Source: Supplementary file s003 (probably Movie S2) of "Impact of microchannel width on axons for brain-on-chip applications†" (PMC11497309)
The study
The authors grow primary neurons from embryonic day 18 rats (cortical or thalamic; which one is not stated for this movie) inside transparent PDMS microstructures on poly-D-lysine-coated glass, and test how spatial confinement affects axon growth.

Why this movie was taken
It belongs to overnight time lapses made at day 2 or 3 in vitro to track axon movement and growth cone flexibility. Cells were seeded at low density in suspension into a hexagonal well (side about 145 µm) that narrows to an area about 50 µm wide and 2 µm high, leading to a row of parallel tunnels 600 nm high and of different widths (roughly 0.1 to 1 µm) at the bottom of the frame. Single confocal view: brightfield in grey, fluorescence in red, most likely the mRuby3 reporter delivered by AAV under a neuronal promoter; not every cell need be labelled. Printed clock 0 to 595 min, 60 frames, about 10 min apart. Scale bar 100 µm.

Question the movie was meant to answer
How do the neurites and their tips move and change shape over the night, in the well and near the tunnels?

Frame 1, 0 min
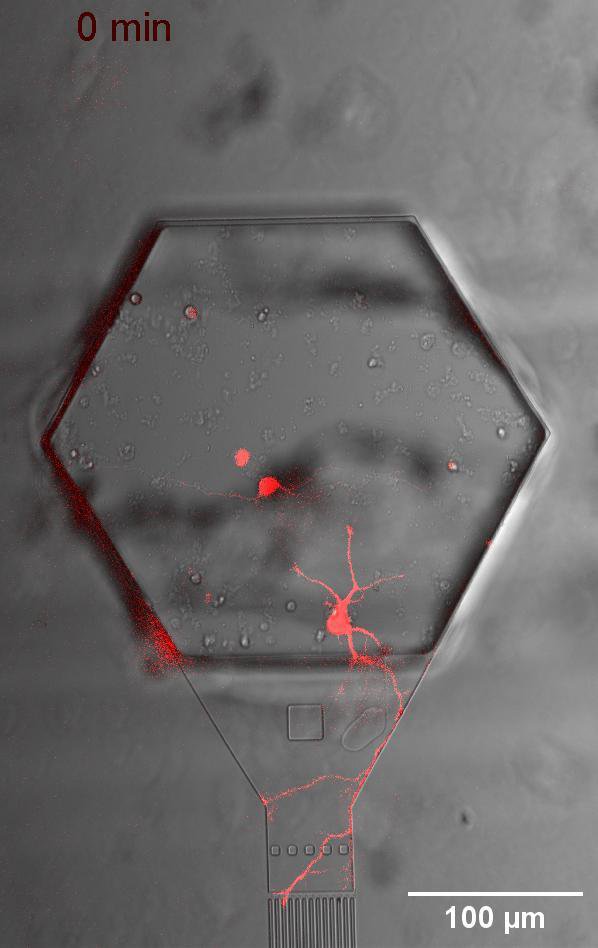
A rat cortical or thalamic neuron, two or three days after plating, is polarizing: one neurite outgrows its siblings to become the axon, while the others stay short and will probably mature into dendrites. In such neurons generally, each tip carries a growth cone, where actin polymerization pushes filopodia and lamellipodia outward, adhesion to the poly-D-lysine lets actomyosin pull, and microtubules advance to consolidate the new shaft.

The reporter, most likely mRuby3 filling the cytoplasm, shows one neuron by the well's exit already clearly asymmetric. Several neurites of roughly 30 to 50 µm reach back into the well, some with broadened tips, while a process about 200 µm long, presumably the axon, has entered the 2 µm-high area. It hugs the side wall, as stiff growing axons often do at edges, then branches three ways: one branch crosses to the opposite corner, one slants over to the tunnel mouths, and a fainter one keeps to the wall, reaching toward the near end of the barrier. The slanting branch already has a stub about 6 µm long inside one tunnel.

A second neuron mid-well extends thin, faint neurites both ways; a rounded labelled body beside it has none and may be dying or poorly attached. Unlabelled neurites could be present unseen. The night will test whether these tips explore, retract, or squeeze further into the 600 nm-high tunnels.

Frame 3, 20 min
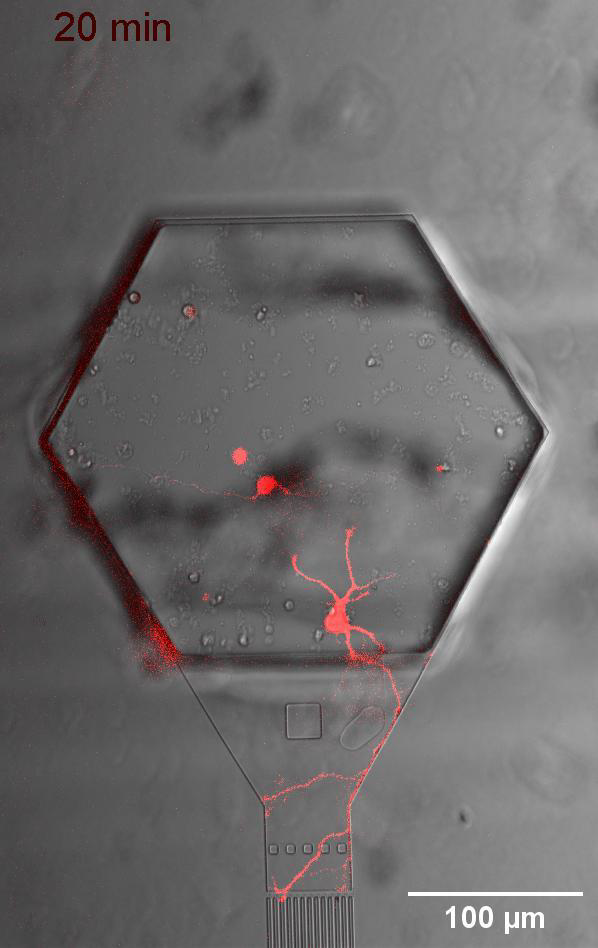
The neuron by the exit is exploring with its tips while its overall shape holds. In the well, its short neurites act independently, as is usual when each growth cone balances actin-driven protrusion against retraction. One tip swells and turns upward with only a few micrometres of gain, the long upper neurite barely changes in length, and the thin one toward the nearer wall shortens and recovers only partly. Near its base, a curled side process opens into a free twig by 20 min, perhaps after losing a contact.

The axon shaft keeps its route, so remodelling is concentrated at its ends. The branch across the narrow area puts out fine spikes, probably filopodia, at the far corner. At the tunnel mouths the leading tip broadens outside the barrier while its stub in the tunnel shortens from about 6 to 3 or 4 µm, as if the growth cone were probing the opening and stalling there.

In the mid-well neuron, one faint neurite is no longer traceable along its full length; retraction is possible, but so is weak signal or lost focus.

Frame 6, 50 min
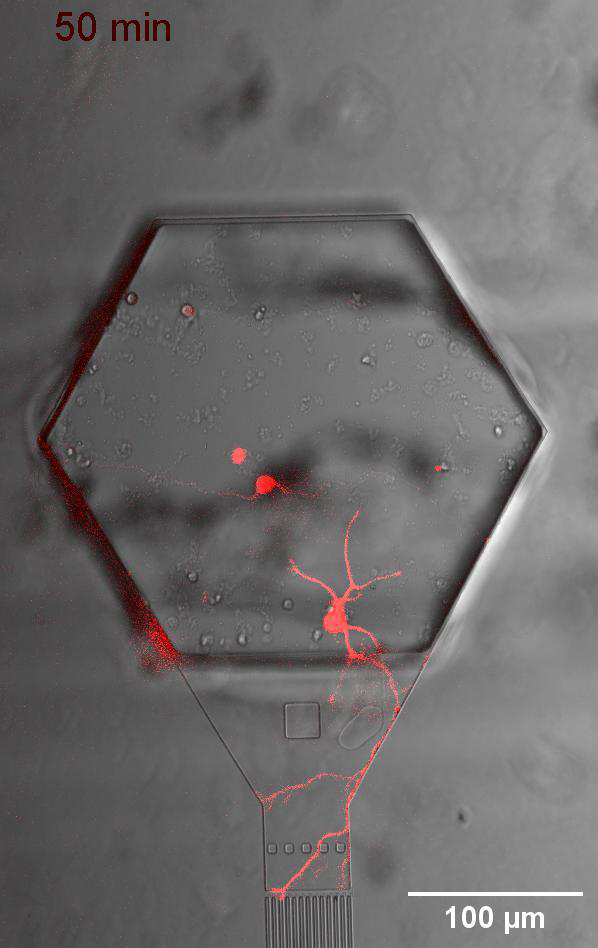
The neuron by the exit is testing several directions at once, with growth and consolidation occurring in different neurites. Its long upper neurite gains roughly 15 µm by 40 min, then gives back about 5 µm. As it advances, its club-like tip gives way to a slender, tapered one, suggesting that a paused growth cone resumed protrusion without yet securing all the new length.

The thin neurite toward the nearer wall barely lengthens but becomes thicker and brighter, probably as cytoplasm and microtubules fill a shaft first laid down by actin-driven exploration. Its small neighbouring twig bends and shortens instead. The left-hand neurite straightens its hooked end with little net growth.

Beyond the step, a process becomes clearer from 30 min, ending beside the square pillar. It could be a new axon branch, although faint signal there at 20 min means better focus may contribute.

The axon's leading tip reshapes at the tunnel mouths, spreading sideways while its stub, now about 3 µm long, stays inside the same tunnel without advancing. This fits continued probing at the barrier.

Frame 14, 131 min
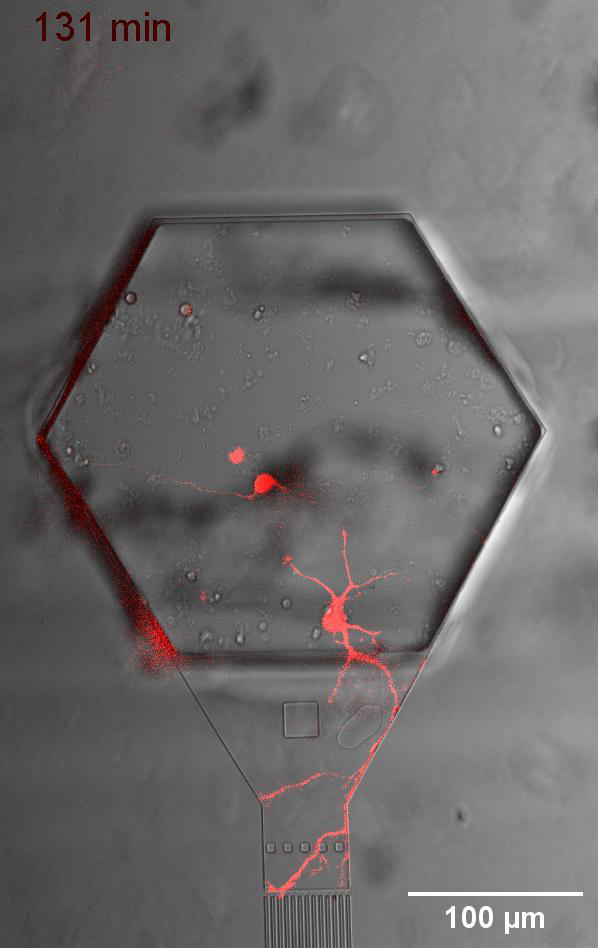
The neuron by the exit is withdrawing its exploratory dendrite-like neurites while the axon and its branches hold or fill out. The long upper neurite gains about 7 µm by 80 min, ending in a small swelling, then loses nearly 20 µm by 121 min and pauses. This suggests weak adhesion, with actomyosin pulling back length that microtubules had not stabilized. The neurite toward the nearer wall thins and fades outward, so the consolidation I inferred earlier was temporary.

Below the soma, an arched process that reached the well's edge loses that reach by 60 min, runs straight and free, arches again around 111 min, and ends as a mostly straight process with a small forked tip, probably after repeated detachment and regrowth.

The process beside the square pillar is now continuous with the axon at the step, strengthening the case for a real branch, though its end barely advances. Near the tunnels, a short side branch sprouts from the slanting axon, and the branch along the near wall brightens down to its end of the barrier. The leading tip keeps spreading along the barrier, while its stub in the tunnel remains only 2 to 5 µm long.

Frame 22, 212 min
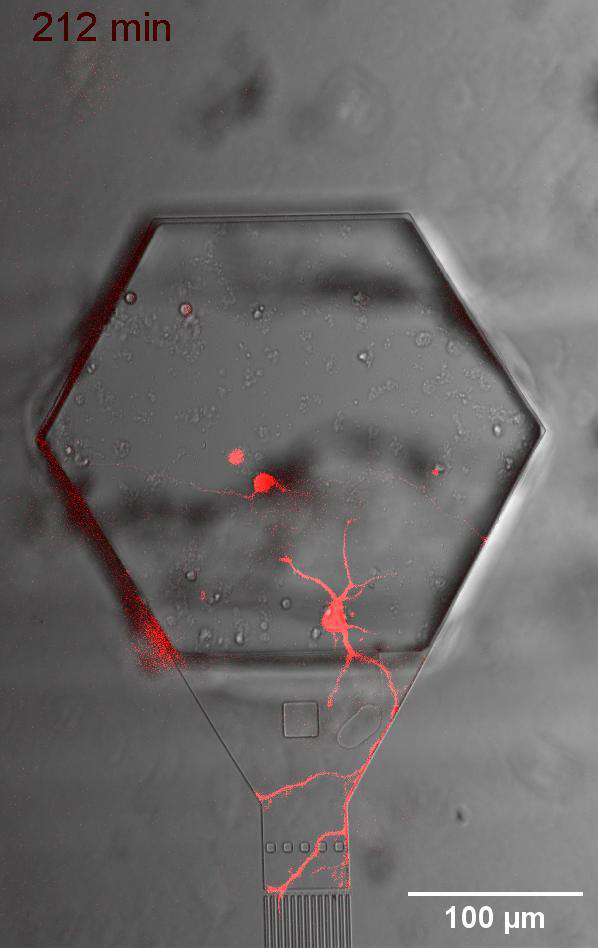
The axon now pushes the small stub at its leading end deeper into the 600 nm-high tunnel. The process inside lengthens to about 10 µm by 141 min and 13 µm at 151, drops back to about 6 µm at 161, and is thin and about 10 µm long at 212. A filopodium or slender growth-cone extension probably fits by deforming, while the bulkier cytoplasm stays at the mouth; whether microtubules follow will decide if the entry lasts. The branch along the near wall ends in bright spots at the other end of the barrier and does not enter.

In the well, the dendrite-like neurites still cycle. The long upper one ends about 5 µm ahead, after advancing, retreating by 202 min and re-extending. The neurite toward the nearer wall swells at its tip around 171 min, then thins. The free process below the soma lengthens by 161 min, then loses more than it gained.

The branch beside the pillar nearly vanishes at 161 min and reappears along the same route; recovery this fast suggests focus loss as much as retraction.

A faint neurite, probably the mid-well neuron's, now traces to the wall, favouring weak signal over retraction earlier.

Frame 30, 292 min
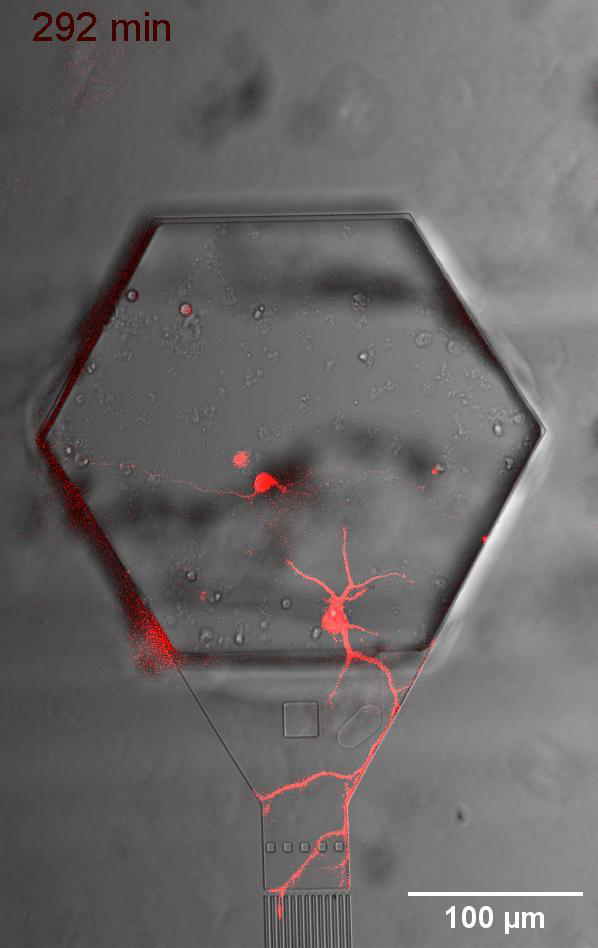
The axon is holding and slowly deepening its foothold in the tunnel. The process inside fluctuates between about 9 and 15 µm, peaking at 252 and 292 min, when it is also thicker and brighter than at 212. More cytoplasm has probably flowed in behind the first probe, perhaps with microtubules, yet each gain is partly lost, so confinement may still limit the bulk of the growth cone. Around 232 min the leading tip also sends a short spike, about 5 µm, into the tunnel nearest the corner, and loses it by 242.

The axon also reaches backward. A thin process along the side wall, patchy earlier, is continuous by 282 to 292 min and runs from the shaft to the well's edge, so the wall probably guides growth in both directions; because the shaft itself brightens through the night, better visibility may contribute. At the far corner, the crossing branch puts a short spike down the wall, while twigs beside the slanting segment shrink.

In the well, the neurite toward the nearer wall gains roughly 10 µm and brightens by 252 min, reversing its earlier thinning. The left-hand neurite loses its broad growth cone at 232 min, rebuilds it by 262 and is thin again at 292. The upper one changes little. These different fates fit siblings competing for shared material, but independent cycling looks likelier here.

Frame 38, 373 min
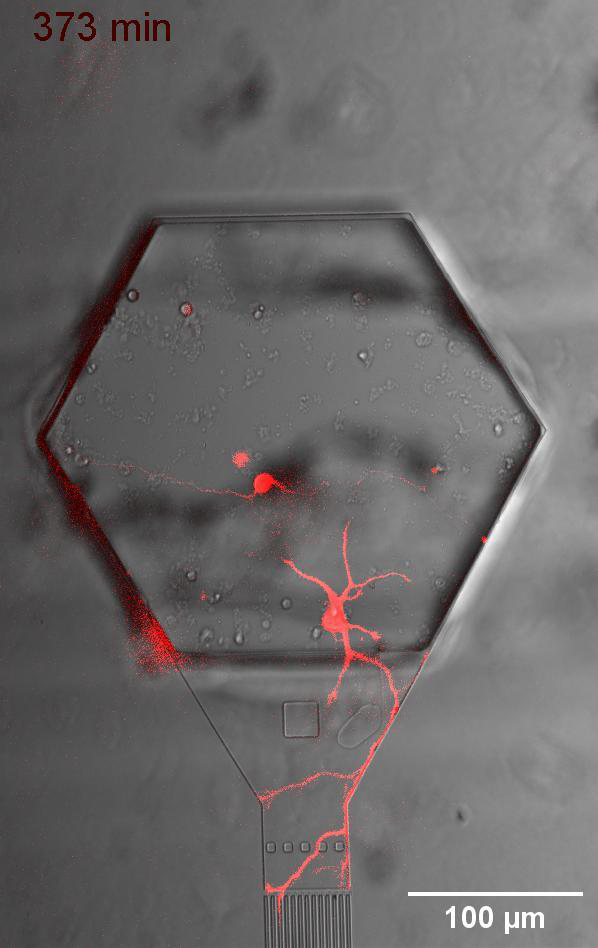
The neuron by the exit is strengthening two side processes near its soma while a distal axon branch thins, so material may be shifting between branches, although local tip cycling could also explain it. The branch beside the pillar, faint at 292 min, becomes continuous and brighter with a swollen tip but gains little length. The free process below the soma also thickens and ends in a club-like growth cone. The branch crossing the narrow area briefly puts out spikes around 323 min, then becomes slimmer and loses its spike down the far wall, while its shaft still spans the gap.

The axon keeps its tunnel foothold, but the process inside is now thinner and no clearly longer, so the filling I suggested at 292 min did not last. Outside, the leading tip spreads toward the corner beside the tunnel mouths, probably still searching along the barrier.

In the well, the left-hand neurite rebuilds a broad tip by 303 min and then narrows again, showing that its earlier thinning was reversible.

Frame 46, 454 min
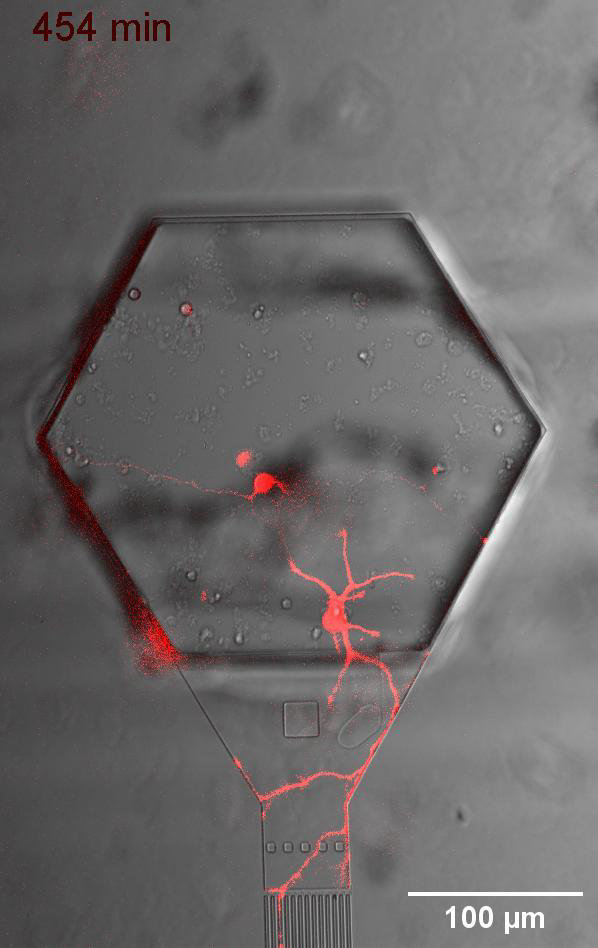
The axon turns its foothold into sustained growth, advancing along the tunnel between about 404 and 424 min until it leaves the field. It gains at least 15 µm in some 20 min, after hours of fluctuation, so my suggestion that confinement limits the growth cone holds only for the entry stage. The sideways spread at the mouth shrinks as the tunnel process brightens, probably as cytoplasm and microtubules commit to this route.

The crossing branch also breaks its stall. From the far corner, a swollen tip climbs the opposite wall toward the well, about 13 µm by 424 min and 26 µm by 444, then slows, while a short spike points toward the tunnels. Wall contact probably channels its growth cone both ways.

In the well, the left-hand neurite surges over the same minutes: it turns toward the mid-well neuron and gains about 10 µm by 424 min with a full, bright shaft. It does not keep this. By 444 to 454 min the shaft has drawn back by a similar amount, leaving a faint trail ahead of it, perhaps a retraction fibre. Contact or attraction is unproven. The upper neurite shortens slightly and swells at its tip.

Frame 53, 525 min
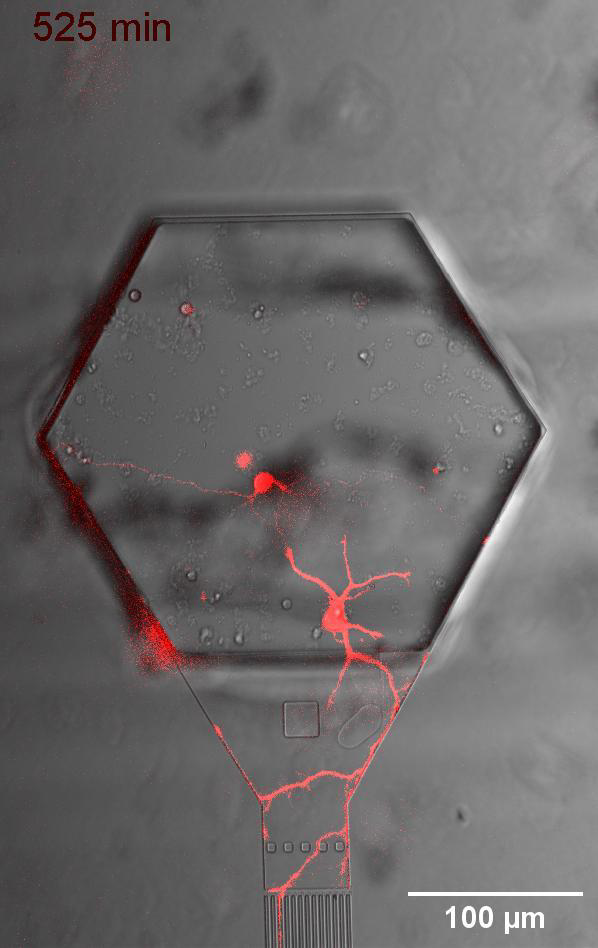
The axon's crossing branch is now growing in two directions along the far wall. Its growth cone climbs toward the well by about 23 µm between 454 and 505 min, fastest at first. It widens around 484 to 494 min, then stops, thins and slips back slightly by 525. Advance has probably given way to a pause, with the new shaft holding. From the corner, a second process lengthens down the wall toward the tunnels in steps: a short spike at 454 min, a faint strand near 18 µm from 484 to 505, shorter at 515, then about 25 µm with a bead near its end at 525. This stop-and-go reach suggests an exploratory branch rather than a stable one.

The tunnel process persists to the edge of the field, supporting commitment, although its tip can no longer be followed.

In the well, the left-hand neurite regrows about 7 µm toward the mid-well neuron and carries a club-like tip. It thus recovers much of the length lost earlier and retraces its former direction, but contact remains unproven. The upper neurite and the branch beside the pillar become thinner, so growth is still selective.

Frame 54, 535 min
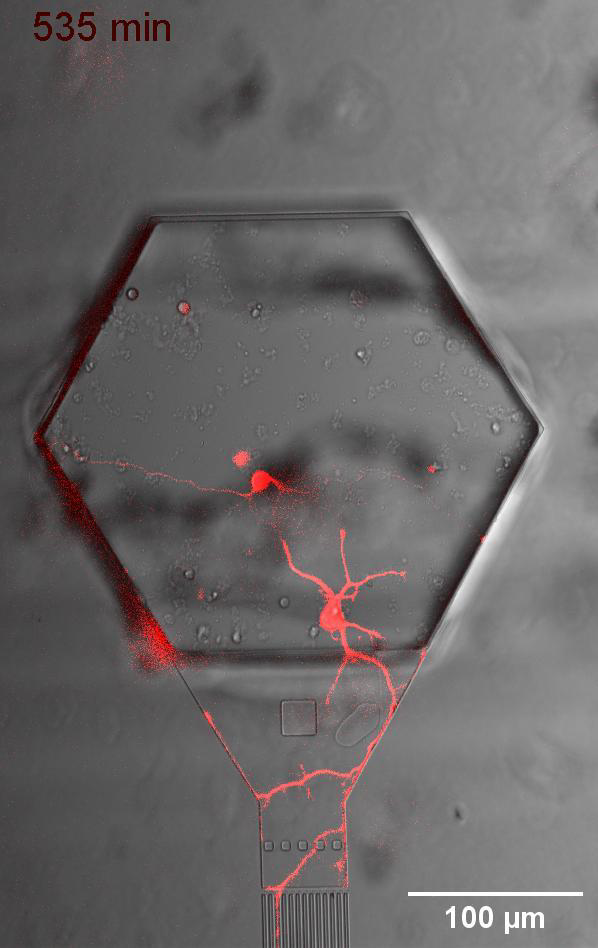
The axon's crossing branch has resumed its climb along the far wall toward the well. Its tip gains about 8 µm in 10 min, so the slip back by 525 min was a brief pause within continuing growth. The growth cone probably regained traction along the wall, and the thin shaft behind it stays continuous. The process running from the corner toward the tunnels looks fainter, which fits a weakly anchored explorer, though low signal could contribute. A short spike also rises from the crossing shaft, probably a filopodium.

In the well, the left-hand neurite trades its club-like tip for a slender one and reaches about 4 µm closer to the mid-well neuron, again suggesting that a paused growth cone has begun to protrude; contact is still not shown. The upper neurite changes little but ends in a compact swelling, while the neurite toward the nearer wall loses a small fork. The process in the tunnel persists.

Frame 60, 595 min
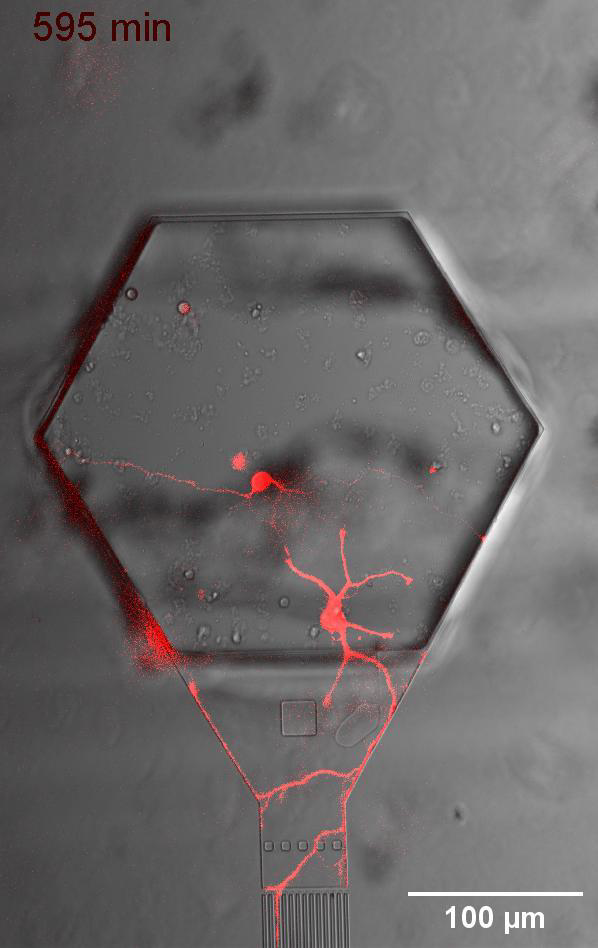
The axon's crossing branch keeps climbing the far wall toward the well, ending the night as the most persistent grower still visible. Its tip barely moves at first, widens and puts out short spikes around 555 to 565 min, then advances steadily. It gains about 20 µm in the hour. The growth cone probably spread, regained grip and pulled forward, while the shaft behind stayed continuous. The opposite process, from the corner toward the tunnels, shrinks to less than half its length by 565 min and only partly regrows, which fits an explorer rather than a secured branch.

In the well, the neurites still cycle. The left-hand one broadens, extends thinly toward the mid-well neuron at 575 min, then loses about 10 µm by 585, so the earlier approach has not become a lasting contact. The upper neurite thins, then rebuilds a swollen tip with little net gain. The free process below the soma gains about 6 µm, while the branch beside the pillar ends club-tipped again.

The tunnel process persists. The branch along the near wall still stops at the barrier, with nothing visible in the tunnels beyond it. Over this night, one wall route and one tunnel held most of the lasting gain, and the short neurites mainly explored.

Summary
A polarizing rat neuron builds its territory by letting each neurite tip explore, then keeping the routes that hold. In such neurons generally, actin drives protrusion, adhesion gives traction, and microtubules stabilize new shaft. The reporter, most likely mRuby3 filling the cytoplasm, shows shape but not these parts, and its signal in the axon shaft rises by about half overnight, so gradual brightening alone does not prove thickening.

At 0 min, the neuron by the exit already has a presumptive axon with three branches: one across the narrow area, one slanting to the tunnels with a short stub inside one of them, and one along the near wall toward the barrier. Its short, dendrite-like neurites extend, swell and retract all night with little lasting gain. The stub stays at roughly 2 to 6 µm until 131 min, reaches 10 to 13 µm at 141 to 151, and fluctuates for hours. Between about 404 and 424 min it advances out of view, and the process persists to 595 min. Around the same time, the crossing branch leaves its corner and climbs the far wall, reaching about 77 µm from the corner by 595 min. The near-wall branch never visibly enters a tunnel. The mid-well neuron keeps two thin processes; the one to the far wall becomes traceable along its whole length late in the night.

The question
The movie answers this partly. In the well, neurite tips alternate between club-like and slender forms, and gains of 5 to 20 µm are often lost within an hour or two (0 to 131 min; 404 to 454 min). At the tunnels, the tip spreads along the barrier with a stub inside (0 to 131 min), lengthens and shortens in the same tunnel (141 to 393 min), briefly tries a second one (232 min), and later grows steadily through (404 to 424 min). The growth cone can therefore deform into a 600 nm-high tunnel. The delay of almost seven hours is not a rule: in two companion movies of this design, axons reaching the barrier established themselves in a tunnel within about 10 to 50 min. Along walls, branches advance in bursts with pauses (414 to 595 min). One axon cannot show how tunnel width matters, and filopodia are poorly resolved at 10 min intervals.

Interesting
1. Three tips surge together at about 404 to 424 min: the tunnel process, the crossing branch and the left-hand neurite, which alone loses its gain. A cell-wide signal or a pulse of transported material could release all three; in hippocampal neurons before axon formation, actin waves once or twice an hour bring growth spurts to individual neurites (PMC4805541). Coincidence is possible; confidence is low to moderate. Imaging many axons with EB3 and an actin probe, and cutting one branch, would test for coupling.

2. The axon also reaches back toward the well: a process along the near wall, continuous by 292 min, and the crossing branch along the far wall later. The geometry that guides axons to the tunnels probably also returns branches to the well. Growth of the crossing branch is clear; for the near-wall process, better visibility may contribute. Wall guidance is likely. Varying wall angle, or patterning adhesion without walls, would test it.

3. The left-hand neurite approaches the mid-well neuron three times, at 424, 525 to 535 and 575 min, and draws back by about 10 µm after the first and last. This could be attraction, failed contact or chance; blurred signal below the mid-well neuron hides whether they touch, and confidence is low. Labelling the two cells differently, with a synaptic adhesion marker, or removing the neighbour would separate these.

